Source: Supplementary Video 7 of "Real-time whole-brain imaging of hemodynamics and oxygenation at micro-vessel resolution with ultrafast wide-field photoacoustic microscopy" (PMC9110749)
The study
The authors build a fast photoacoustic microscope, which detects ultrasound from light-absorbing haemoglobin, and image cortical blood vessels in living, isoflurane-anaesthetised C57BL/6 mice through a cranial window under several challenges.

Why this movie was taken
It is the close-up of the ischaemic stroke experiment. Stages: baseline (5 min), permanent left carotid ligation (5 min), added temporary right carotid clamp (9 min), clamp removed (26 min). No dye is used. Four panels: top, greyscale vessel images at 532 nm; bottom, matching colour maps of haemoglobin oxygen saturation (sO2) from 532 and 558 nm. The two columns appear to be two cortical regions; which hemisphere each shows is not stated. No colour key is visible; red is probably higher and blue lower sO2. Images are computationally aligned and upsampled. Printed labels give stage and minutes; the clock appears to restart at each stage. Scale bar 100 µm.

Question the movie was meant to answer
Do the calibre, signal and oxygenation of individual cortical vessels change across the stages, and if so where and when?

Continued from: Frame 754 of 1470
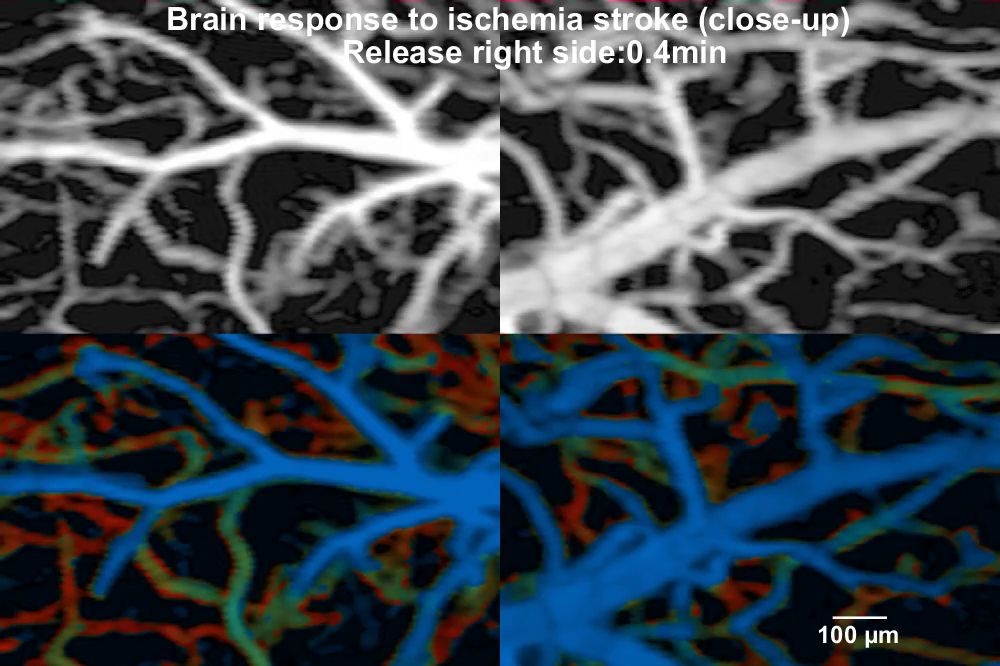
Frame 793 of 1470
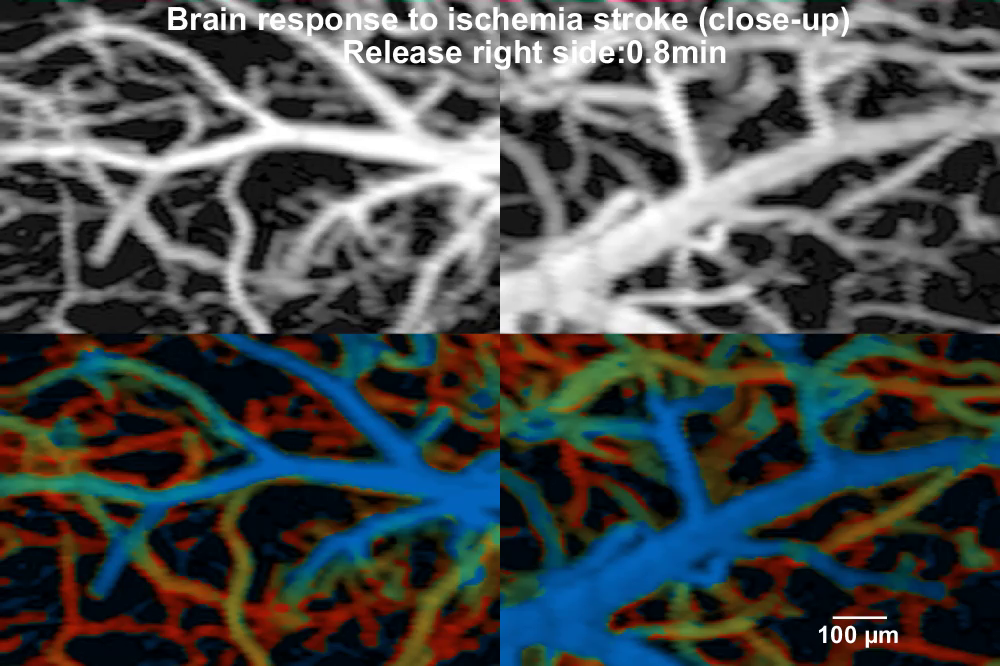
Reperfusion now reaches this cortex, abruptly and from the arterial side. Oxygenation stays low to 0.7 min, even dipping slightly in small vessels around 0.6. Within a few seconds, sO2 then climbs in the right-hand oblique arteriole, the branch below the trunk and a thick vessel near the upper tributaries, and in a vessel beside the left trunk's downstream end. Because the latter two had matched the veins but rise with the arterioles, they are probably arteries that had been carrying desaturated blood. At the same moment the upper part of the left crossing arteriole, empty since about 1.2 min of bilateral block, refills, so pressure as well as oxygen has returned.

By 0.8 min the upstream left trunk, its upper tributary and some small right-hand tributaries reach intermediate sO2, while both main trunks stay near the floor. This order fits fresh blood crossing the capillaries and pushing out stagnant, oxygen-depleted blood, with tissue still extracting heavily. Both regions respond, suggesting that the right carotid also feeds the left-carotid territory through collaterals.

The fine mesh brightens at 532 nm, probably as red cells refill capillaries, though sharper focus may contribute. Trunk calibre shows no clear change.

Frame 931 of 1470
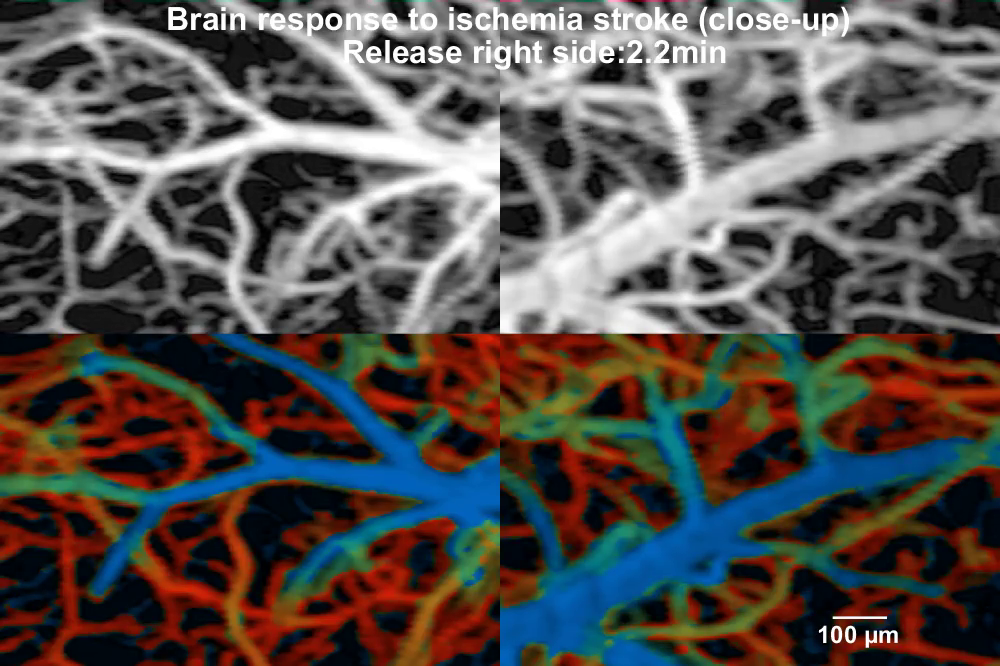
Reperfusion is now working its way down the venous tree, but slowly and unevenly. On the right, the two upper tributaries leave the scale's floor by about 1.3 min, slip back around 1.7–1.9, then reach intermediate sO2 at 2.2; the short side vessel on the trunk's lower part also rises from about 1.3 min and largely holds. The trunk itself barely moves. It probably mixes blood from many territories, most still returning heavily deoxygenated blood, and a small rise could be hidden at the floor. On the left, the upstream trunk improves while the downstream trunk and the oblique upper tributary stay low.

Small vessels and arterioles share the late dip and rebound on both sides, so part of the 2.2 min rise may reflect systemic oxygenation or wavelength drift rather than extra local flow. The right-hand curving arteriole below the trunk is continuous from 1.0 min onward and parts of the left mesh fill in, consistent with red-cell refilling, though focus may contribute. Trunk calibre is unchanged.

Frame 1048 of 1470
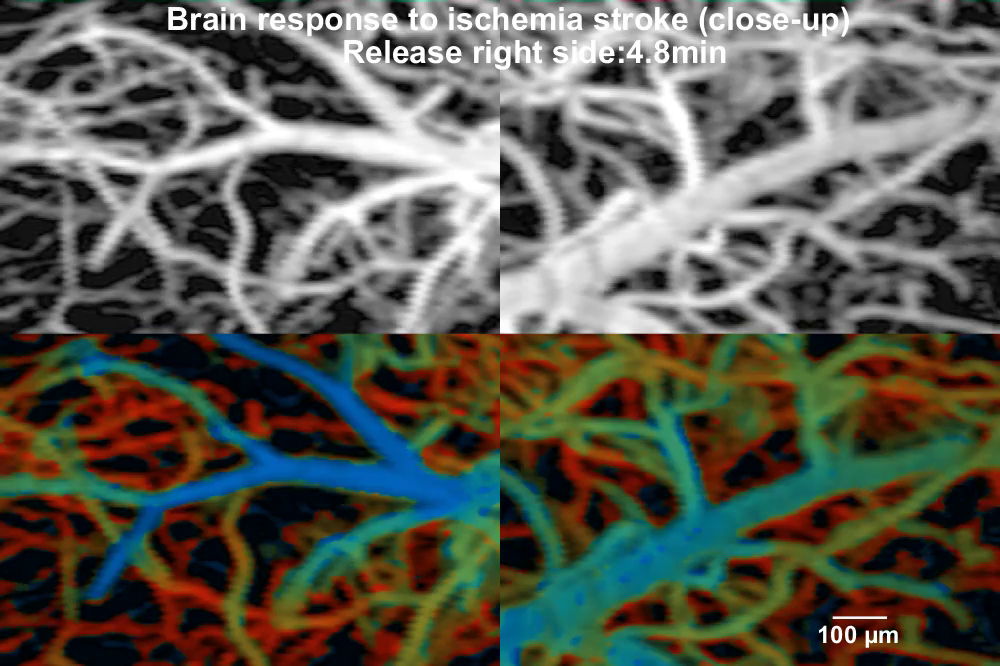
Reperfusion finally reaches the large right-hand vein. After fluctuations shared with its tributaries, the trunk is still near the scale's floor at 3.0 min. Its narrower upstream end begins to rise by 3.9, and the whole trunk gains oxygen by 4.8, least at its downstream end, with the curved tributary and the branched vessel below it also improving. This upstream-to-downstream order fits better-oxygenated blood from several territories replacing and diluting the depleted column.

Many slender vessels in both regions, including probable arterioles, end slightly lower than at 2.2 min while these veins rise. Such opposite changes are hard to explain by a uniform systemic rise or wavelength drift. Tissue is probably extracting less oxygen per red cell because flow has increased, although reduced metabolism in injured tissue could do the same.

The recovery comes with more blood in the bed. The fine mesh fills in further, and both trunks look about a tenth wider than at 2.2 min, as expected when inflow and venous pressure rise, though brightness and focus also affect apparent width. The left trunk nevertheless stays desaturated except near its downstream end, where the lower tributary joins, consistent with weaker collateral supply to that territory.

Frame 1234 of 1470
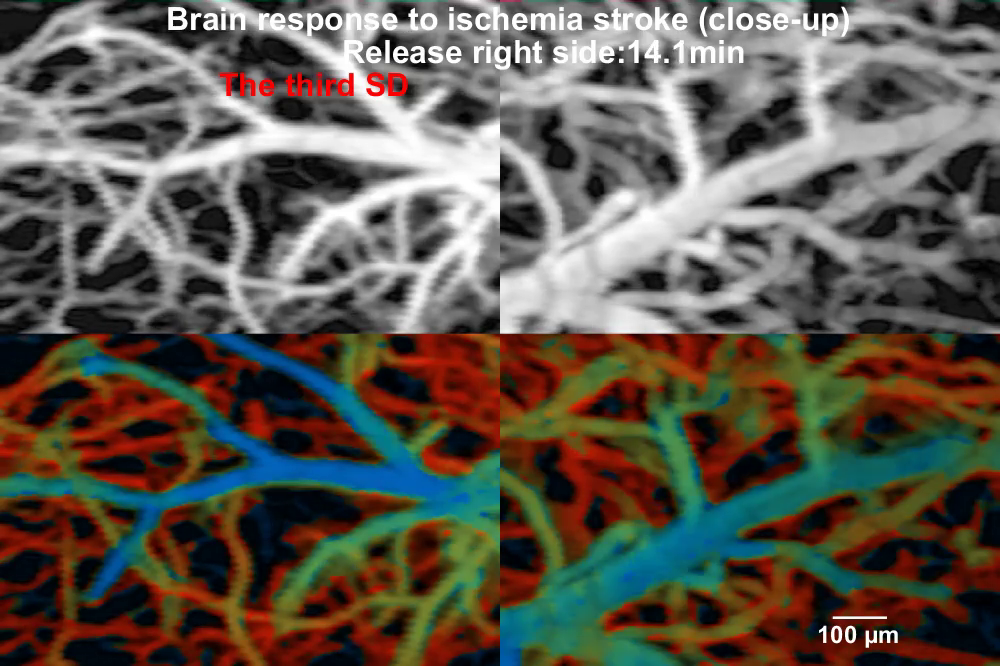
Spreading depolarisation shuts arterioles in the left region, briefly and reversibly, each time a wave arrives. "SD" most likely marks such waves, in which neurons and glia lose their ion gradients; no electrical signal is shown. At about 8.3 min, during the first SD, the arterioles below the left trunk's downstream end lose their blood column and are back by 8.5. During the second, from about 11.2 min, they vanish more completely for some 20 seconds and refill by 11.8. The lower venous tributary that drains them drops toward the scale's floor each time. Potassium released by depolarising cells probably constricts these arterioles when cells repumping ions need oxygen most. The upper left vessels and the right region show no such pulse.

The right region follows another course. Its trunk and tributaries return to about baseline sO2 by 7.9 min, stay there at 9.4, then fall by 10.9. Small vessels on both sides share much of this swing, so breathing, pressure or drift may contribute. From about 12.7 min its curving and oblique arterioles dim and do not return by 14.1, when small vessels regain oxygen but the trunk and branched vessel fall further. That is a slow local loss, not a passing wave; constriction, plugging or focus could explain it.

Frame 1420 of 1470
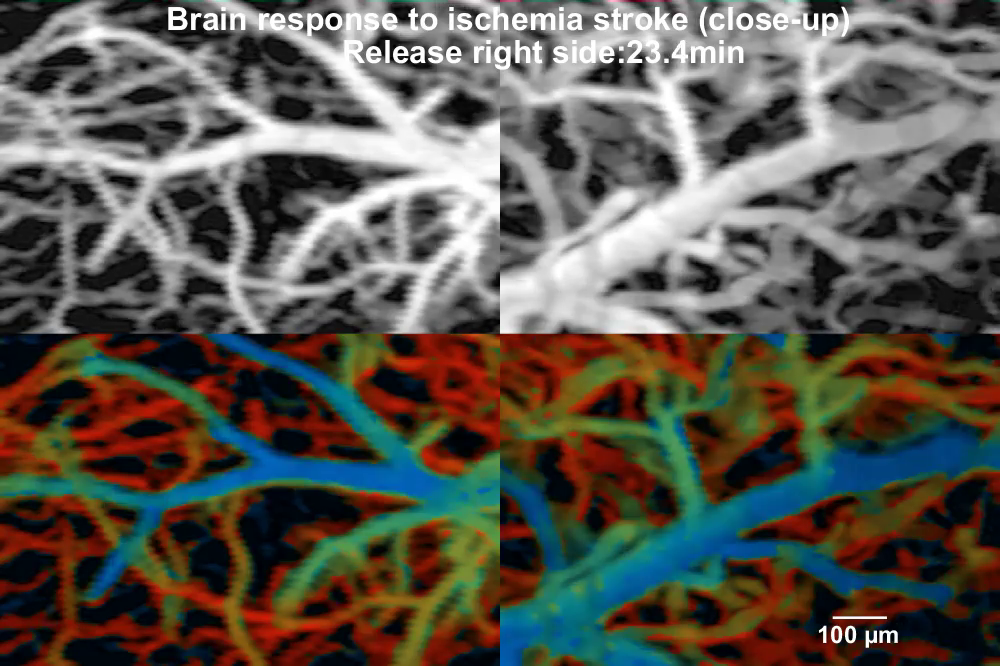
Two different failures now run side by side: repeated passing closures on the left and a lasting deficit on the right. On the left, the arterioles below the trunk's downstream end vanish again during the third SD, from about 14.6 min, and the fourth, from about 19.0 min, for roughly half a minute each, then refill. The venous tributary draining them falls steeply at the same time. This fits depolarisation waves constricting arterioles on the side whose carotid is still tied. No closure is visible here during the fifth SD, at about 21 min, so that wave either missed this region or affected it weakly.

Beneath these pulses, oxygenation swings in both regions: low by 15.6 min, partly recovered at 17.2, highest near 18.7, low again at 20.2 and partly recovered by 23.4. Such synchrony favours breathing, blood pressure or wavelength drift.

The right curved tributary breaks from the pattern. It misses most of the 18.7 min peak and sits near the floor for most of the time from 20.2 min, with a weaker 532 nm signal suggesting fewer red cells. The trunk's upstream end also stays low, and the branched vessel ends low. The faded right arterioles have not returned. With no wave-like pulse on the right, sustained arteriolar constriction or capillary plugging is likelier than repeated SD there, while the trunks remain blood-filled.

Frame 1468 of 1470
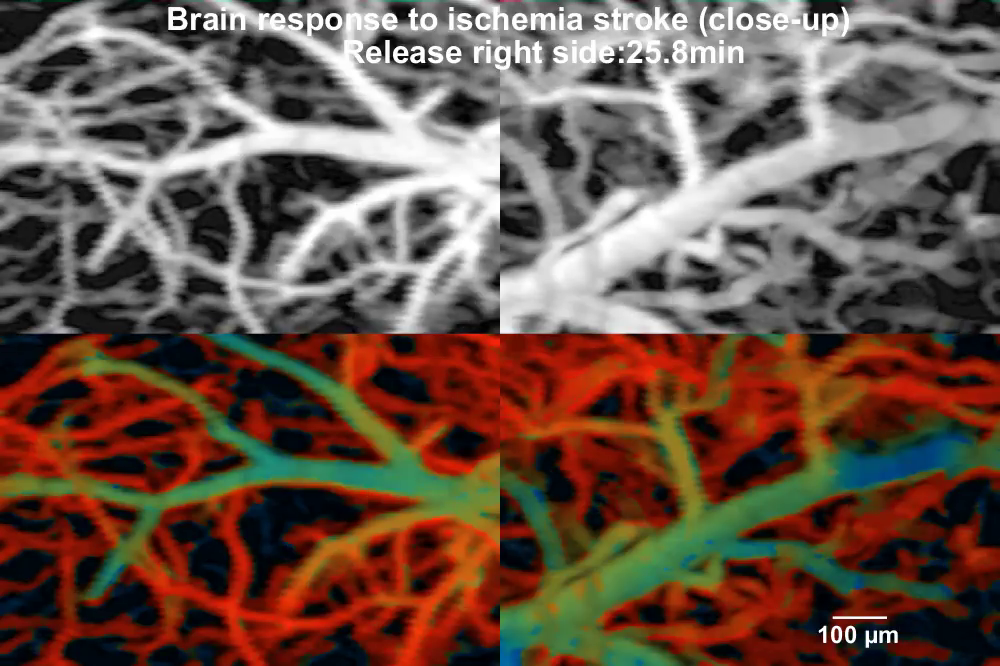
Cortical oxygenation rises in both regions as the recording ends, but one venous territory still lags. sO2 steps up by 23.8 min, wavers until about 25.0 and climbs again by 25.8 in probable arterioles, fine mesh and veins. The left trunk now leaves the scale's floor along its whole visible length, although its carotid remains tied. Better collateral inflow and lower extraction could explain this, but the shared timing still allows a systemic swing or wavelength drift, and the movie stops before persistence can be tested.

The right trunk shows a local difference: its upstream segment stays near the floor, while the trunk becomes intermediate just where the upper tributary enters. That tributary's better-oxygenated blood probably dilutes a small, slow stream from a poorly supplied territory. The branched vessel gains less than its neighbours. The right curved tributary also recovers partly, so its earlier deficit was not fixed. Trunk calibre and 532 nm signal hold, so oxygenation changes without visible venous widening or collapse.

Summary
Pial arterioles feed the cortical capillaries, where tissue extracts oxygen, and veins carry away what remains. Haemoglobin reports filling and oxygenation here, not flow. Tying the left carotid lowered venous sO2 mainly in the left region, beneath swings shared by both. With the right carotid clamped too, veins in both regions were at the scale's floor by about 0.1 min, the fine mesh had thinned and the trunks looked narrower; the fall itself is hidden by a dissolve. At 1.1–1.3 min many probable arterioles lost their blood column; most refilled by 1.9–3.2 min with the clamp still on. Release had little effect until 0.7–0.8 min, when arteries reoxygenated abruptly, then small veins, and the right trunk by 4.8 min. During the first four labelled SDs, left-region arterioles closed for seconds to half a minute and refilled. From about 12.7 min the right region slowly lost arterioles and did not regain them. By 25.8 min most vessels had reoxygenated, but parts of the right venous tree had not.

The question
Largely yes. Oxygenation changes: left veins under left ligation (frames 133–229), all veins under bilateral block (277–460), uneven recovery after release (793–1468). Signal and calibre change most in arterioles and mesh: closure at 520, partial refilling by 568, SD closures near 1120, 1180, 1246 and 1336. Large veins change modestly: under bilateral block trunk width is roughly a tenth to a fifth smaller, and after release the right trunk ends slightly wider than at baseline; brightness and focus affect such widths. Frames held or dissolved at stage changes (100–130, 232–274, 688–718) cannot time the responses. The whole-brain companion movie places the two regions in opposite hemispheres, the left one apparently on the ligated side. Flow and absolute sO2 remain unknown.

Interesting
Arterioles in both hemispheres closed almost together about a minute after the clamp, then reopened during ischaemia. An early depolarisation could do this, though pressure collapse is possible. In rats the first depolarisation comes later, about 155 s after bilateral occlusion (PMC9259535). Confidence: closure high, mechanism low. Test with DC potential or potassium recording, arterial pressure and direct lumen imaging.

Each of the first four SDs closed the same left arterioles and desaturated the vein draining them; the right showed no such pulse. Confidence: event high, inverse neurovascular coupling moderate. Test with DC recording, flow imaging and potassium-channel or calcium-channel blockers.

On the right, the oblique and curving arterioles faded from about 12.7 min and are still missing or broken up at 25.8 min, while nearby veins stay desaturated. Because labelled waves were not seen there, lasting constriction, plugging or swelling is likelier than SD. Confidence: moderate, since the image is softer. Test with two-photon red-cell tracking, a vasodilator and histology.

Arterial oxygen rose about 0.7 min after labelled release, and the large vein took minutes. Slow collateral refilling, high extraction or clamp timing could explain this. Confidence: sequence moderate to high, cause low. Test with laser speckle flowmetry, tissue-oxygen probes and a logged release time.

